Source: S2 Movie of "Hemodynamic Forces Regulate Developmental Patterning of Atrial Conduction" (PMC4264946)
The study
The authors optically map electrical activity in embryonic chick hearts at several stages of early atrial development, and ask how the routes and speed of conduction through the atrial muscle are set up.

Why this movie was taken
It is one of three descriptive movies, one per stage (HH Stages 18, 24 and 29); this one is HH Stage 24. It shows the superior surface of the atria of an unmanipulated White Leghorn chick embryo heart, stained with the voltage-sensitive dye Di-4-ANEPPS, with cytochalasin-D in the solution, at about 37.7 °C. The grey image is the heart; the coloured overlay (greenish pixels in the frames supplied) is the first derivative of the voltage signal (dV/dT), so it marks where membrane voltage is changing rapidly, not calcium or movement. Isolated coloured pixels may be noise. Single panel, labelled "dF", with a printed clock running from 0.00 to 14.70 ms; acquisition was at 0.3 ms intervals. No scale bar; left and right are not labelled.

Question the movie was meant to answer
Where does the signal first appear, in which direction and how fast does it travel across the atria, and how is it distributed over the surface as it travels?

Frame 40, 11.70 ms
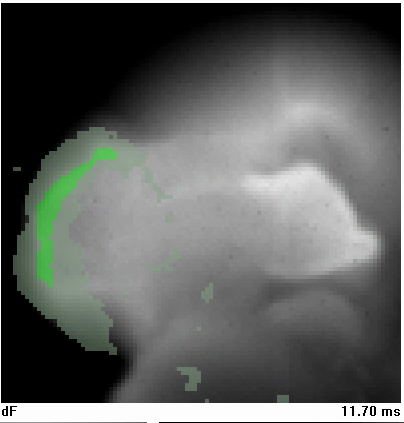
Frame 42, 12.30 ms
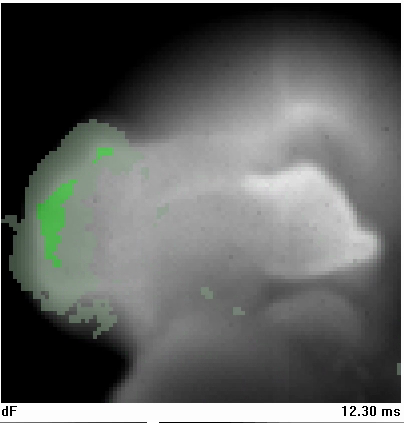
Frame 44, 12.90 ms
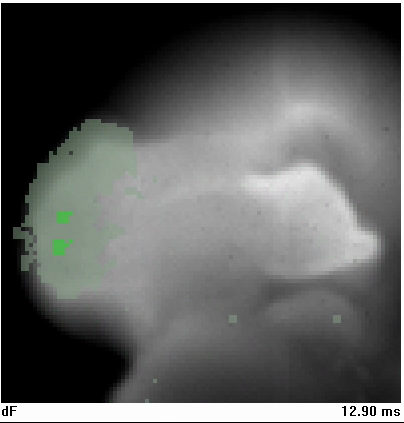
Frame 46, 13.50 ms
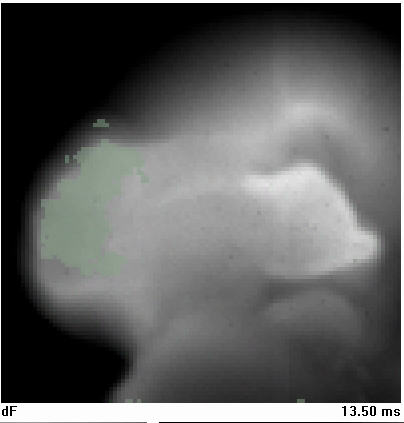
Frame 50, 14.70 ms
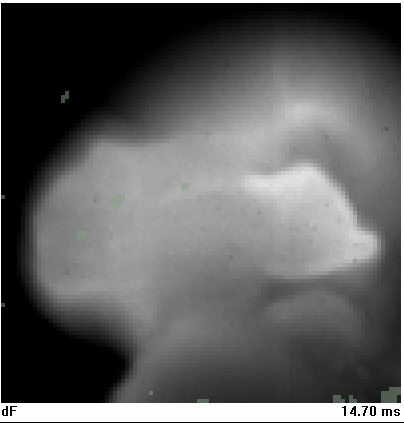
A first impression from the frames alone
Larger-lobe muscle that had gone quiet is marked again, in order from the outer wall inward. Seen: after the steep band reaches the outer wall, weak dV/dT spreads back over the quiet area behind it (12.0-12.9 ms). The outer wall and lower margin then fall silent first, so the signal's centre shifts inward until it dies out after 14.1 ms. Known: myocytes only a few ms past their upstroke should be refractory, so the same cells should not refire. Inference: excitation may round the lobe and return along its underside or in inner trabecular muscle, seen as blurred light through a thin wall. A slow late upstroke phase or a filtering effect is also possible. If the return is real, a surface dV/dT map mixes two layers, which would bias speeds measured from it.

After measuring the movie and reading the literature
Voltage signal runs back across left atrium
In one beat of one embryonic chick heart, the voltage signal reaches the outer edge of the left atrium and then appears again, weakly and moving inward; the likely but untested reason is that the camera also sees deeper muscle, such as the far wall of the hollow chamber, as the wave comes back.

What is not tested comes first. This is one beat of one Stage 24 heart, seen as a quantised overlay. Unfiltered traces, a view of the underside and repeat beats are not available, so the cause is inferred.

The chick atrium at this stage is a hollow sac seen from above. The wave leaves the sinoatrial region, sweeps over the roof and reaches the outer rim of the larger lobe, labelled left atrium in Fig 1D. The first reader saw muscle behind the front marked again from the rim inward. That is confirmed: 4,909 lobe pixels were marked, fell quiet and were marked again after 12.9 ms, against almost no marks before or after the beat.

The two marks make a hairpin in space and time. The first runs outward and the second inward in 21 of 21 rows, with a gap of 1.4 ms near the rim and 5.2 ms some 80 screen pixels further in. Projected speeds are about 35 px/ms out and 47 px/ms back. The brighter green band also turns round, moving outward to frame 40 and inward through frame 44.

Some measurements go the other way. The end of the second mark does not run cleanly inward, mean last marks get earlier again beyond x 80, and the lowest rows peak almost together. The right-atrial tip has a second rise, but its onset runs weakly towards the rim, so it does not replicate the return.

A late upstroke phase or filter ringing should follow at a fixed lag and in the same direction. Light blurred from the rim should stop with its source, yet the interior outlasts the rim by over a millisecond. Refiring within a few milliseconds conflicts with refractoriness. The simplest account, about 0.80 likely, is a wave that rounds the margin and returns in deeper muscle, the underside or inner trabeculae, seen through the thin roof.

The other movies do not settle it. Stage 18 shows a retreat of a few camera pixels, cut off by the end of the file, and Stage 29 shows none; neither draws the faint level.

The paper does not mention it in the passages read, and Fig 1C gives one time per pixel. The nearest known result is the alligator ventricle, where two-step upstrokes in 2 of 6 animals revealed two layers. New here is only the place, an embryonic atrium, and the inward direction. The worry about biased speeds is unmeasured and probably minor, since the paper measured the right atrium from the dV/dT maximum.

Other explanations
(a) Slow late upstroke phase or temporal-filter ringing: predicts a fixed lag in the same direction. Found lag 1.4-5.2 ms and reversed onset and centroid order. The near-simultaneous rows and opposite fade leave some room. About 0.06; filter settings unknown.
(b) Light scattered or blurred from the rim: predicts no mark once the source stops. Green ends after frame 44 (12.9 ms) and the rim is last marked at about 12.8-13.0 ms, yet the interior lasts to about 14.3 ms. Sole cause about 0.03; blur may widen the mark and help explain near-simultaneous rows.
(c) Motion: cytochalasin-D present; grey values at sampled pixels return to baseline; no registration was run. About 0.02.
(d) Refiring of the same roof cells: about 0.01, on refractoriness.
(e) Inner trabeculae instead of the underside: not separable; it lies inside the 0.80 above (about 0.24).
(f) Deeper tissue activated by its own route (septum or floor), not round the rim: the delay shrinking at the rim argues against it, the near-simultaneous lower rows and the x 140-175 strip for it. About 0.08.

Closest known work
NEAREST: PMC5940360 (opened in passages), alligator ventricle: 2 of 6 animals gave two-step optical upstrokes, with separate activation maps from each step and matching electrograms, read as trabecular then compact layers. Same: one pixel reports two layers. Left as new: the embryonic chick atrium, and a second component that travels back from the rim; here without electrograms or a second animal.
PMC6331446 (opened in passages), embryonic mouse ventricle: seeing double upstrokes depends on staining of both layers, focal depth and resolution.
PMC5715694 (opened in passages), review: maps are 2D projections; early surface signals are assumed to represent the thin wall. Front-back mixing not described in the passages read.
PMC4164003 (opened in passages): modelled humped upstrokes above cavities; dual humps over intramural re-entry.
PMC4400155 (opened in passages): depth and lateral parts of the upstroke, rabbit ventricle.
PMC5747520, PMC4161048 (opened in passages): 3D zebrafish heart mapping.
No open paper found reports an inward return in embryonic atrium; paywalled work was not reachable.

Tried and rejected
Fixed-lag tail: disfavoured, since delay depends on distance. Midpoints of the two runs in the separated patch were uncorrelated (r=-0.02): against a fixed lag, but also not the negative correlation a clean reversal would give. Second-off fit in the patch: opposite sign. Right-atrial tip as a replicate: dropped, since its second-on and second-off fits run towards the rim (+0.0102 and +0.0206 ms/px, R2 0.14 and 0.30). Rank P values: not used, blocks are not independent. S3: not a fair negative. Not run: raw traces, depth, repeat beats, filter change, image registration, effect on the paper's speeds.

